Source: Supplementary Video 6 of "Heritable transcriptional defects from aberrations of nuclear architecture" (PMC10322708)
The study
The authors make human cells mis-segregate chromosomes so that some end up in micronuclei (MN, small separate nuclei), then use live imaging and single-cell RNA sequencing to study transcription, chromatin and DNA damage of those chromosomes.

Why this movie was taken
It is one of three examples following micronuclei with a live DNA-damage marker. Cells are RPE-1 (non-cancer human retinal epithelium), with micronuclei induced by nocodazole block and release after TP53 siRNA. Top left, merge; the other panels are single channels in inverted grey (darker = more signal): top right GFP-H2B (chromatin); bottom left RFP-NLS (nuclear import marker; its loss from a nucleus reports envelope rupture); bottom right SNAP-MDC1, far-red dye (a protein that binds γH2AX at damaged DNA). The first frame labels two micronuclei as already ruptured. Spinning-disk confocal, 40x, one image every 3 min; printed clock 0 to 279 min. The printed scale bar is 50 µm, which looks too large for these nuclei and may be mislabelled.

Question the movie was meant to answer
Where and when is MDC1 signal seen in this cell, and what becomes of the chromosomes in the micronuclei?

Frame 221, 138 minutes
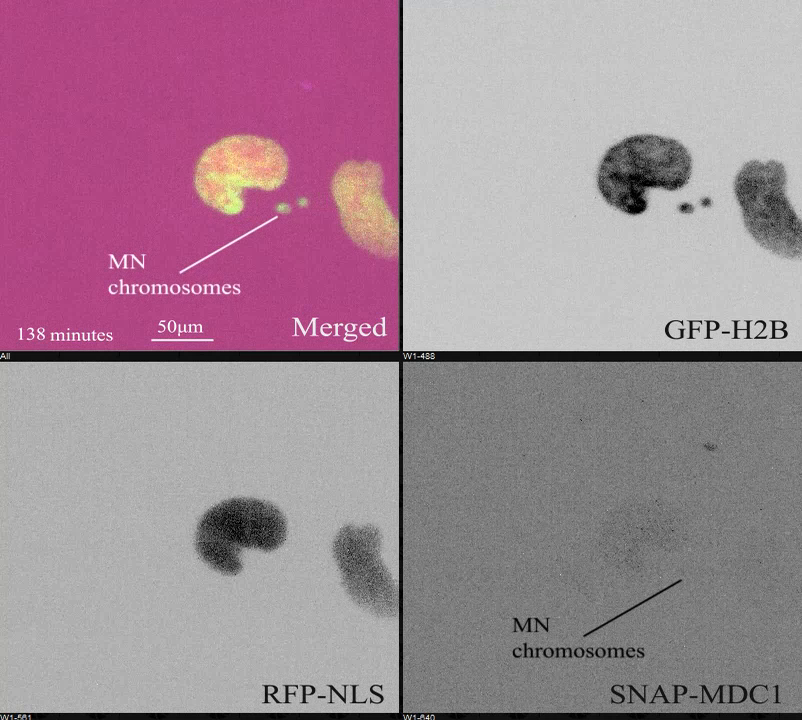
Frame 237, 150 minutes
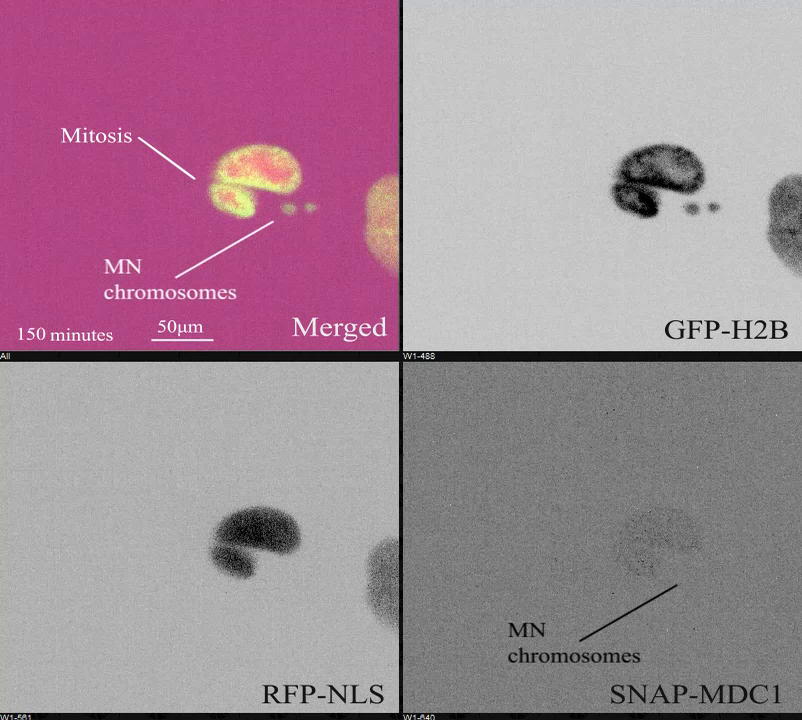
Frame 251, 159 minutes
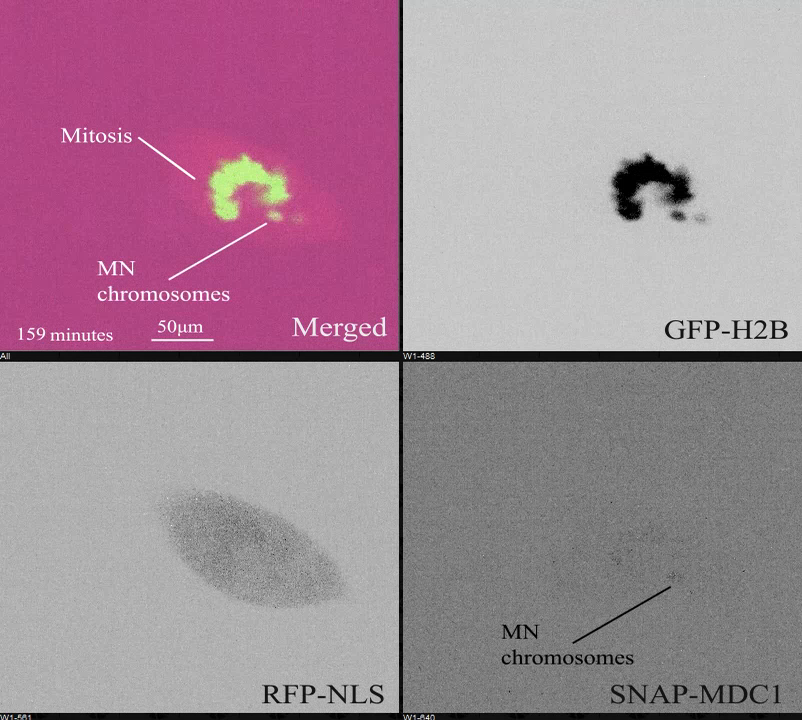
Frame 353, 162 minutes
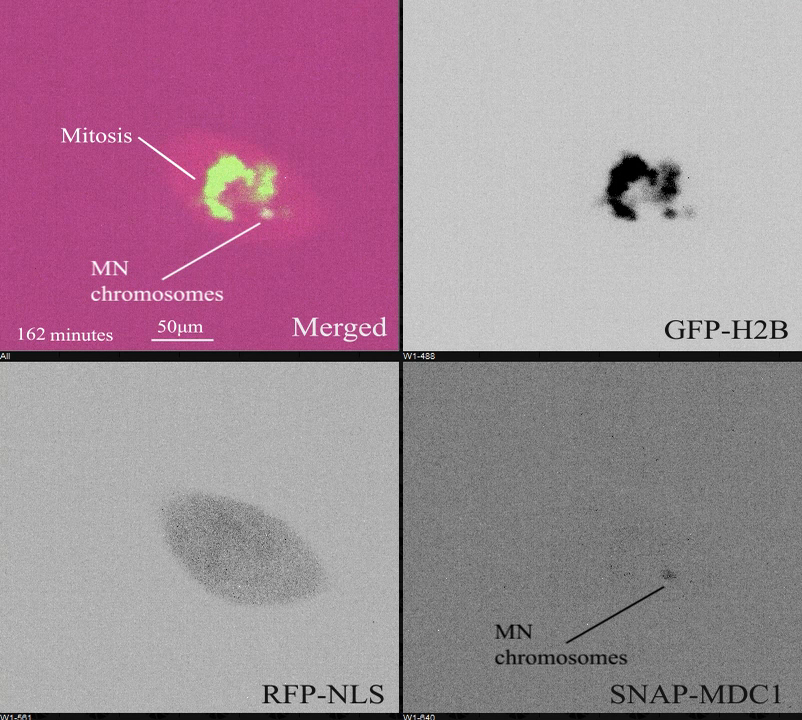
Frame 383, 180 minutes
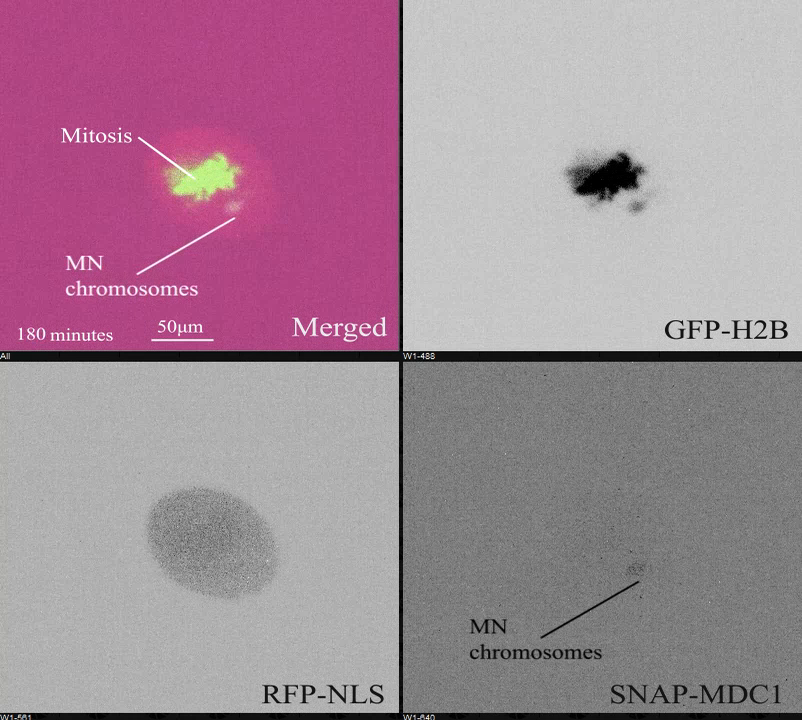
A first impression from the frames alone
MDC1 focus appears within minutes of envelope breakdown although the micronucleus had been ruptured for over two hours. Frames: neither micronucleus holds RFP-NLS from 0 minutes and neither shows MDC1 through 150. RFP-NLS is released from the primary nucleus by 156, a weak MDC1 spot appears on the larger body at 159 and is clear at 162. Inference: either old damage stays invisible because MDC1 is confined to the primary nucleus, or breaks form at mitotic entry. If the first is right, lack of MDC1 in ruptured interphase micronuclei is a false negative for damage and envelope breakdown works as a delayed readout.

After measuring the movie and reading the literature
Damage marker reaches micronucleus only at mitosis
In three of three filmed cells, one micronucleus that had already lost its barrier gained a DNA-damage protein only when that protein left the main nucleus at cell division, as the source paper itself reports; whether the damage was older was not tested.

The test that would settle the cause, a direct damage label or cytoplasmic MDC1 before breakdown, cannot be run on these movies. What follows is timing and location, in three cells chosen by the authors.

A micronucleus is a small extra nucleus with a fragile envelope. In this cell two had ruptured before filming: neither held the import marker. The first reader saw the damage-binding protein MDC1 stay off both for two and a half hours, then appear on the larger one within minutes of mitotic envelope breakdown. That is correct. The larger body is at single-frame noise through 156 minutes, 7 noise units at 159 and 20 at 162, then flat. The long pause at 162 is a held image. Averaging 50 interphase images leaves a small excess on it, 0.96 +/- 0.19 grey levels, about a ninth of the nucleus, which may be bleed-through, so "none" should read "little or none".

The import marker leaks one image before MDC1 does. At 156 minutes it is cell-wide, yet MDC1 is still on the main chromatin and the micronucleus is unlabelled; at 159 MDC1 falls there, rises in cytoplasm, and the focus begins. Video 5 gives the same order by measurement, and Video 4 by eye, where automatic measurement failed. So in 3 of 3 cells the focus begins when MDC1 leaves the main nucleus.

This favours delayed access: a ruptured micronucleus sits in cytoplasm, where MDC1 is scarce. How scarce is uncertain; I obtained about 29-fold and 7-13-fold with different backgrounds. That the damage was already present is inference, at about 75%. Mitotic damage of micronuclear chromosomes is published and would give similar timing. One fact limits the access reading: only 3 of the 4 ruptured micronuclei in these movies gained a focus. The smaller one here did not, though it fades in the chromatin channel, probably leaving focus. Release of MDC1 is therefore not shown to be sufficient.

The source paper reports this. It states that SNAP-MDC1 was not visible on cytoplasmic micronuclear chromosomes in interphase, "presumably because it is sequestered in the main nucleus", and that some were brightly labelled after breakdown. Extended Data Fig. 9c shows it, and the legends repeat it. The nearest other paper opened, PMC10307639, finds cytoplasmic CIP2A on lesions in ruptured interphase micronuclei, without need of MDC1.

The warning that missing MDC1 does not mean missing damage in a ruptured interphase micronucleus follows from the authors' own sentence. I add only minute-scale onset in these cells, and score it low.

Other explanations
1) New damage at mitotic entry (about 15% as main cause; may contribute). For: PMC7347108 reports mitosis-specific replication and damage on bridge and MN chromosomes; the source paper invokes mitotic damage for MN bodies from MN intact until breakdown, 7 of 28. Against: fast plateau and coupling to MDC1 release, neither decisive since gammaH2AX can spread in minutes. Test needed: gammaH2AX or DNA-end label just before breakdown; cannot be run here.
2) Mitotic kinase or chromatin change that allows MDC1 binding (about 7%): coincides with release, untested. Test: cytoplasmic MDC1; cannot be run.
3) Detection, focus or display artefact (about 3%): larger MN stays in focus in H2B before the focus appears, the same measure finds z 20 afterwards, and Video 5 repeats it. A weak interphase signal below detection stays possible.

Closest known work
PMC10322708 (source, passages and figures opened): same observation and same explanation; it does not plot the onset by minute. PMC10307639 (opened, passages): cytoplasmic CIP2A with TOPBP1 binds lesions in ruptured interphase MN without needing MDC1; different marker, converse location. PMC7347108 (opened, passages): second wave of damage in mitosis, supports the rival. PMC10937182 (opened, passages): review of CIP2A-TOPBP1-MDC1 and ruptured MN. PMC7177644 (not opened, abstract): KPNA2 imports MDC1. Left as new: only onset measured to 3 min and the one-image lag of MDC1 behind NLS, in three selected cells; no new biology.

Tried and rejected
First mitotic tracking rejected: focus and pointer line were masked; redone in a check. Automatic MN measurement in Video 4 failed (no body passed the size filter, and the drawn ellipse fell in the noise box), so Video 4 counts by eye only. Interphase excess on the larger MN not pressed because bleed-through is possible. The 29-fold ratio was weakened after a check gave 7-13. Search for repair-factor shortage in MN found nothing relevant.

